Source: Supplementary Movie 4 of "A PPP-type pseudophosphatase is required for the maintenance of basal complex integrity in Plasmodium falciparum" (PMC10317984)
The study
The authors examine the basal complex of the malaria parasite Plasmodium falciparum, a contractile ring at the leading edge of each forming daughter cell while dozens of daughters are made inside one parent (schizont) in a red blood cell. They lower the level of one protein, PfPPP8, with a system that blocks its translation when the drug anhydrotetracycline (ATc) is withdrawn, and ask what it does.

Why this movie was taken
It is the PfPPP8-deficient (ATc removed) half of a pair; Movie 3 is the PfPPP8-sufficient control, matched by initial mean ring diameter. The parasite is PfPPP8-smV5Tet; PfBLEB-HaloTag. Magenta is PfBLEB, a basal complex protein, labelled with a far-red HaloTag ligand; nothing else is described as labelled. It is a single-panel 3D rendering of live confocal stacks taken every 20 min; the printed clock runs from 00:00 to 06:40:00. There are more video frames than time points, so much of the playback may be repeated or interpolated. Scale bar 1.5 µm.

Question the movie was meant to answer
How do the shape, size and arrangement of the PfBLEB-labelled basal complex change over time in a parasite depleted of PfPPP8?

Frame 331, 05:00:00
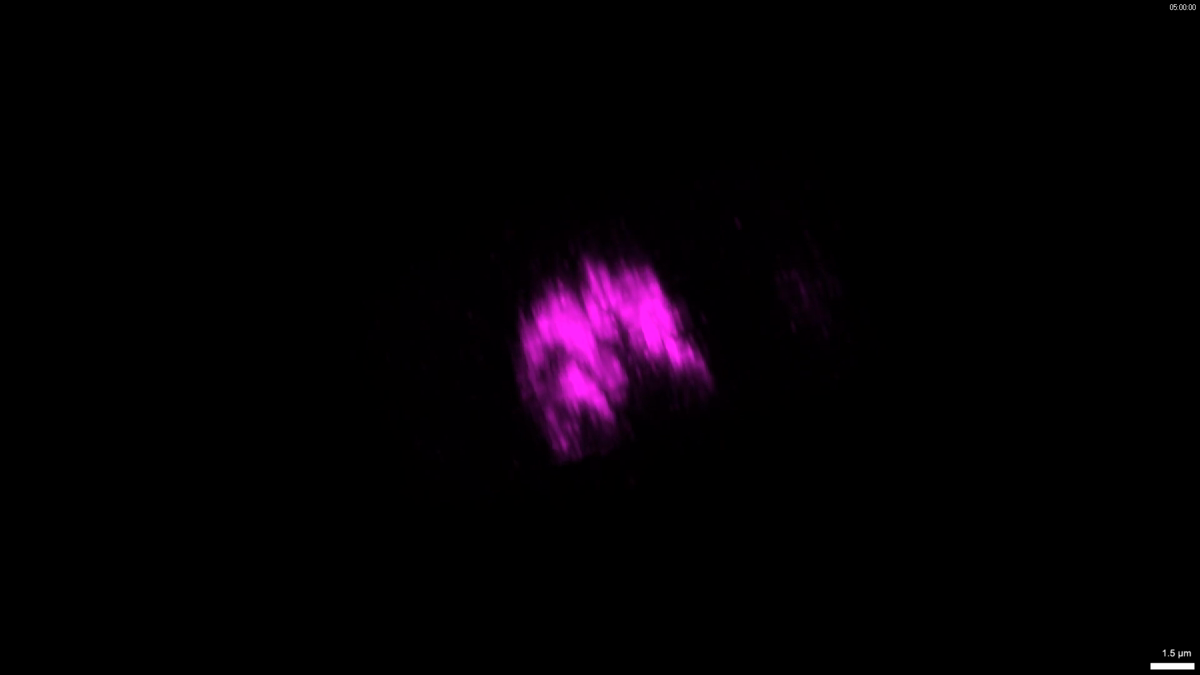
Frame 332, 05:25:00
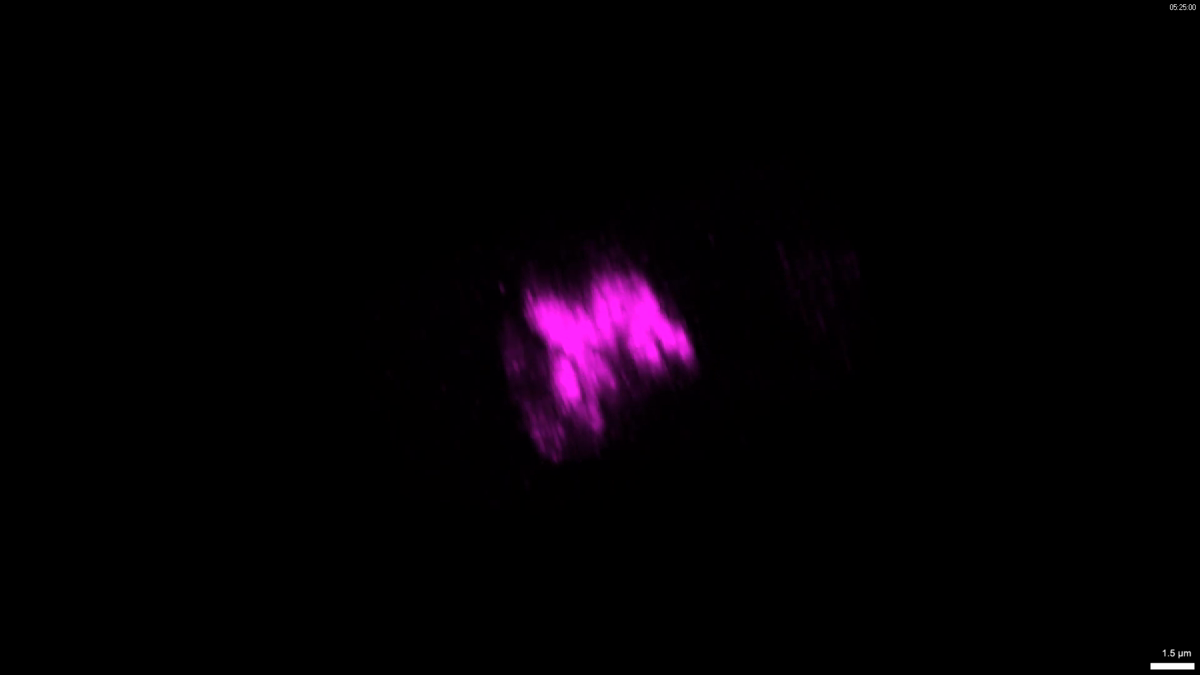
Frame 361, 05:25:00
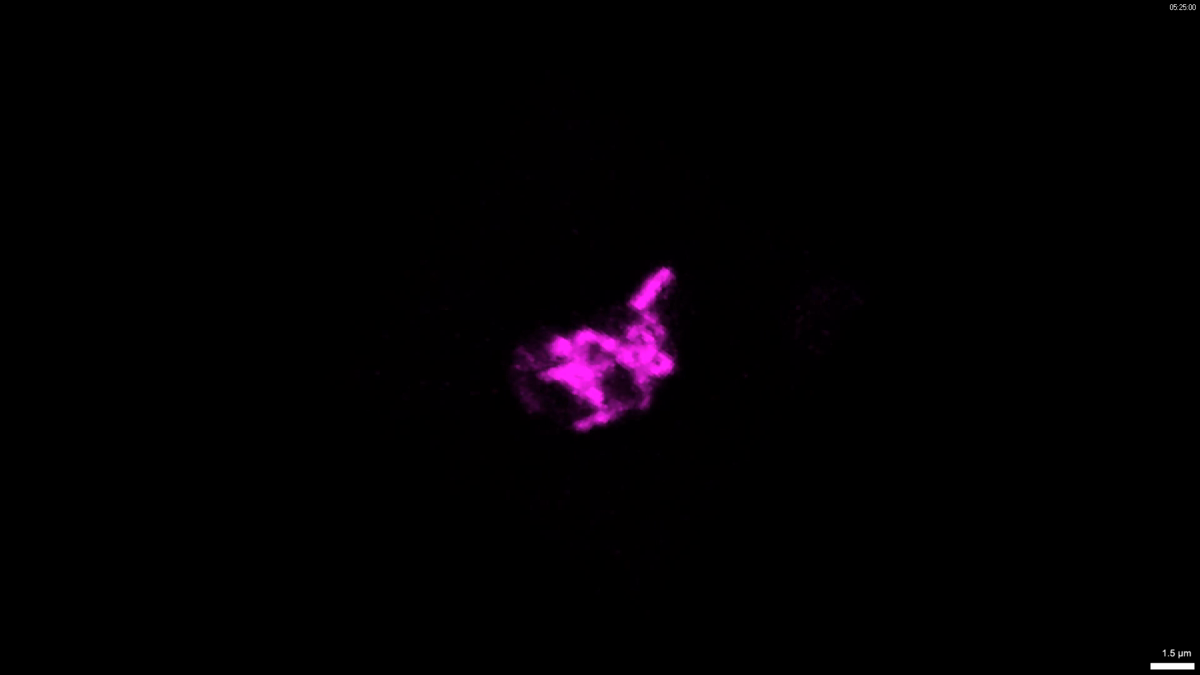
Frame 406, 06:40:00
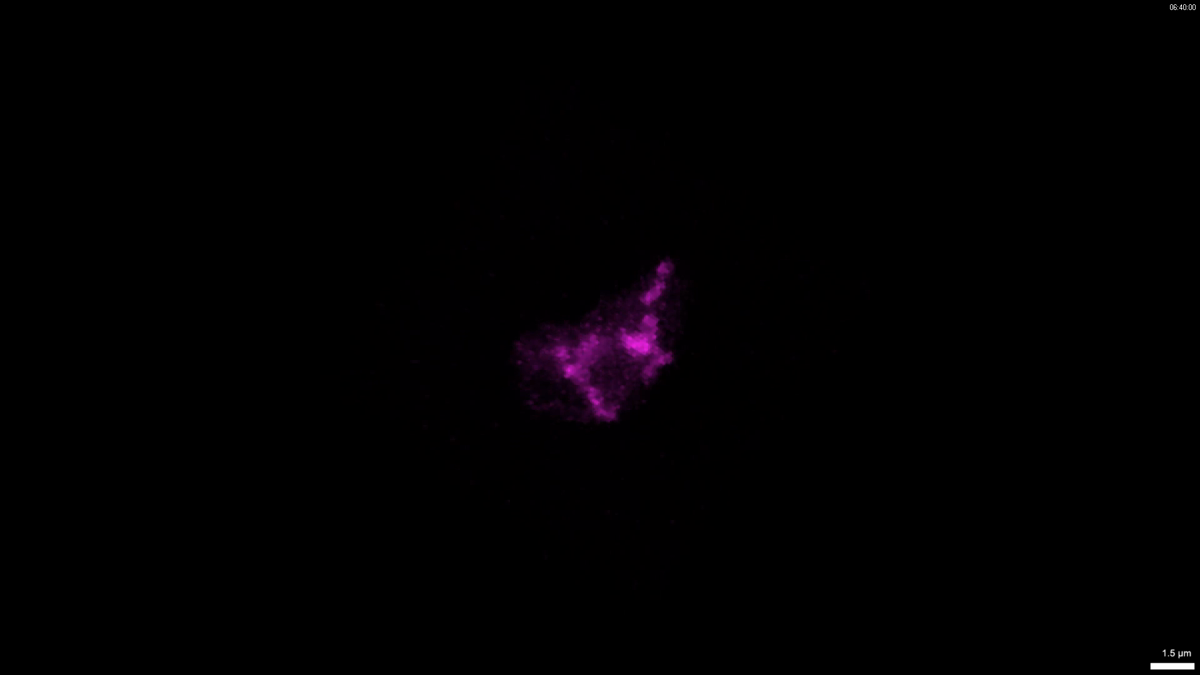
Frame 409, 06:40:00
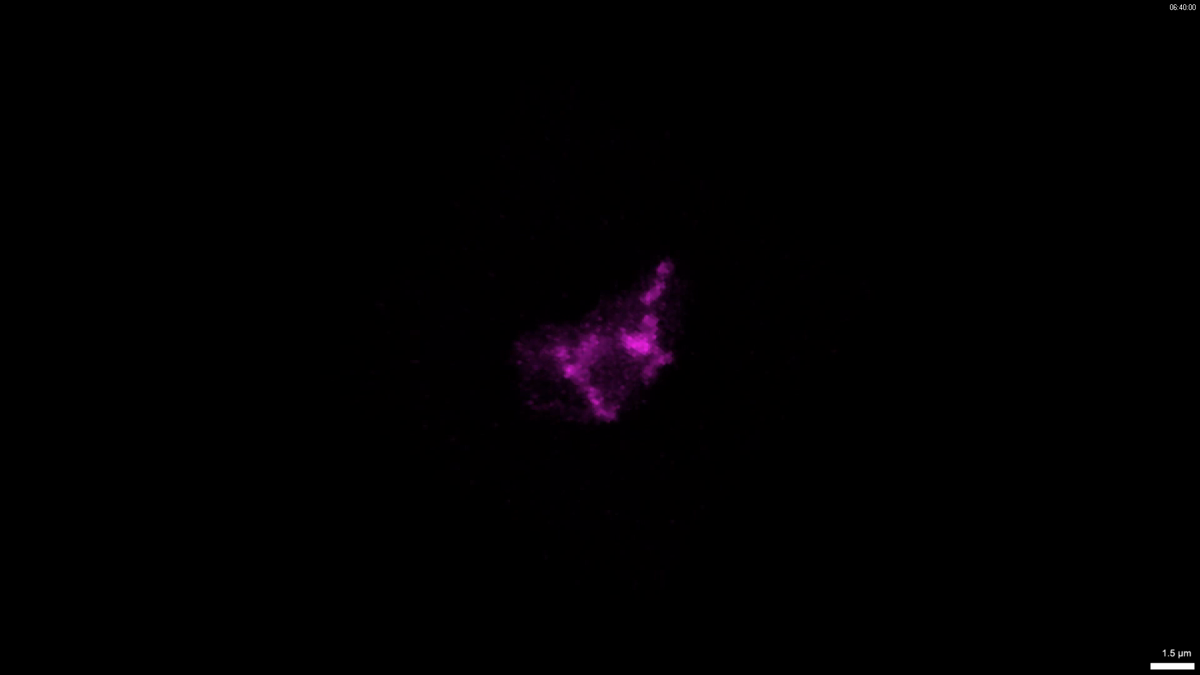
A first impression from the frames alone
The final PfBLEB loss looks disproportionate: dense walls fade while dim material holds. Between 6:15 and 6:40 the thick walls and tip bar dim strongly. The faint flank of the rounder half stays visible at roughly its earlier level, and a grainy haze still fills the space between walls and the area beside the bar. The notes record no brightening of dark spaces, but the wall-to-haze contrast clearly drops. The noted totals (about 0.9, 0.75 and 0.4 of the 5:25 value at 5:50, 6:15 and 6:40) give a larger fractional loss at each step, whereas a constant bleach per stack gives equal fractions. Both features fit PfBLEB leaving the assembled walls by disassembly, proteolysis or leakage after the parasite loses integrity. Focus loss also softens walls more than haze, so it is the main rival. Display saturation of the walls before 6:40 would hide some earlier loss.

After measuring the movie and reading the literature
Collapsed rings dim by half; surrounding haze remains
In the last recorded step of one malaria parasite lacking PfPPP8, the thick walls left from its collapsed division rings lose about half their displayed glow while the faint glow between them falls by only about a tenth; loss of focus could produce much of this, and no link to the missing protein is shown.

What could not be tested comes first: there are no raw stacks, no side view after 5:25, no membrane marker and no blot, and the result is one transition in one parasite.

By the end of Movie 4 the PfBLEB rings of this PfPPP8-depleted schizont have collapsed into thick walls and a bar. The reader proposed that these walls then fade out of proportion to the dim material.

In the rendering they do. Each late stack is a static repeat. Totals fall to 0.92, 0.78 and 0.45 of the 5:25 value. In the last step walls keep 0.49 (0.44-0.51) and haze 0.91 (0.80-0.98); one step earlier both kept about 0.85. But in the step before that, walls and haze also diverged (0.88 and 1.26, the haze interval reaching down to 0.97) while the cell moved, so only the halving of the walls is special to the end.

The details are partly wrong. The dim flank falls to 0.68. The centre and bar side rise about 1.2x, yet with fixed masks the centre merely returns to its 5:50 level and the bar side rose more in the previous step, when walls had hardly faded. The haze therefore gives no evidence of released PfBLEB, and most wall signal is not recovered in view.

Defocus or drift is as likely as biology. A sharp-plus-broad blur of the 6:15 image reproduces the walls and most of the interior; it over-predicts the rim outside the cell, 5.3 against 2.0, but a display black level could hide that. Mid-scale detail drops, and a faint neighbour disappears one step earlier. A brightness drop over a constant floor fits similarly, against which the darkest pixels also fall.

No movie repeats the whole pattern, 0 of 3. In PfPPP8-sufficient Movie 5 walls fall to 0.79 at the last step, against 0.92-0.96 before, but haze (1.09) stays within its own range. Its neighbour rises 1.17, though that cell varies twofold. Depleted Movie 6 shows no fall; Movie 3 moves too much. A PfPPP8-specific effect is unsupported.

The paper does not report this. Fig. 3d stops at 4:00, and Supplementary Fig. 9d shows PfBLEB fluorescence rising late. The nearest opened paper shows PfMyoJ and PfSLACR leaving the basal complex before egress. What would be new is PfBLEB fading from collapsed walls.

Seen: disproportionate wall fading in one rendering. Untested: cause. Late PfBLEB loss about 40%, defocus or drift about 40%, bleaching or weaker excitation about 15%, display about 5%.

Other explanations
1. Defocus, z-drift or truncation in depth, about 40%. FOR: sharp-plus-broad blur (sigma 24 px) predicts wall 98.5, centre 27.1, bar 20.8, left 16.5 against observed 98.8, 32.8, 26.5, 14.7; plain blur improves the fit slightly (rms 18.3>16.8) and mid-scale detail falls 0.221>0.189; the faint neighbour disappears one step earlier (15,513>253>0). AGAINST: predicts shell 5.3 (observed 2.0); finest texture does not soften (0.063>0.073, possibly noise). A display black level could hide faint spill. It cannot be excluded.
2. Bleaching or weaker excitation plus a constant in-cell floor, about 15%. FOR: slope 0.45 with offset 9.6 fits about as well as blur (rms 17.1); regional haze rises are within variation. AGAINST: darkest in-cell percentiles fall; step losses 8, 15, 42% are not constant. A one-off laser drop cannot be excluded in Movie 4, because the neighbour is gone.
3. Pure display artefact, about 5%. A power-law tone curve preserves proportion and clipping acts oppositely; untested for other render settings.
4. Effect of PfPPP8 loss: not supported. 1 of 2 deficient parasites fades, and 1 sufficient parasite loses some wall signal.

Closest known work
Nearest: PMC11175456 (opened). PfMyoJ and PfSLACR leave the basal complex after contraction and gather in central agglomerates, probably the residual body, while PfCINCH stays around or above 50%. Same: a ring protein leaving the ring before egress. Different: other proteins, normal parasites, compact agglomerates. What would be left as new is only that PfBLEB itself fades from collapsed walls, in one parasite and one step, with cause untested.
PMC10317984 (source, opened): PfPPP8 is lost before egress; PfBLEB is reported to stay at the basal end and to gain mean fluorescence, which points against a general PfBLEB loss.
PMC6522492 (opened by keyword): PfCINCH-deficient parasites can egress; no fading of ring protein in the passages read.
PMC4760376 and PMC9360017: abstracts only, basal complex dynamics in Plasmodium and Toxoplasma.

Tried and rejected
Power-law remapping: little improvement (rms 17.6 vs 18.3). Additive floor: fits well (17.1) but not the falling dark percentiles. Simple blur: sigma 10 px nears the centre (30.5 vs 32.8) but gives shell 5.4 vs 2.0. Signal conserved in view: rejected. Haze brightening as evidence of release: withdrawn, because fixed masks show equal or larger changes in earlier steps. Movie 4 neighbour as bleaching control: unusable, gone by 6:15. Movie 5 neighbour as control: weak, since its own signal varies 111k-262k and it may be building rings. A check crop cut off part of the cell and was not used. Movie 3 clock segmentation failed; image jumps were used.

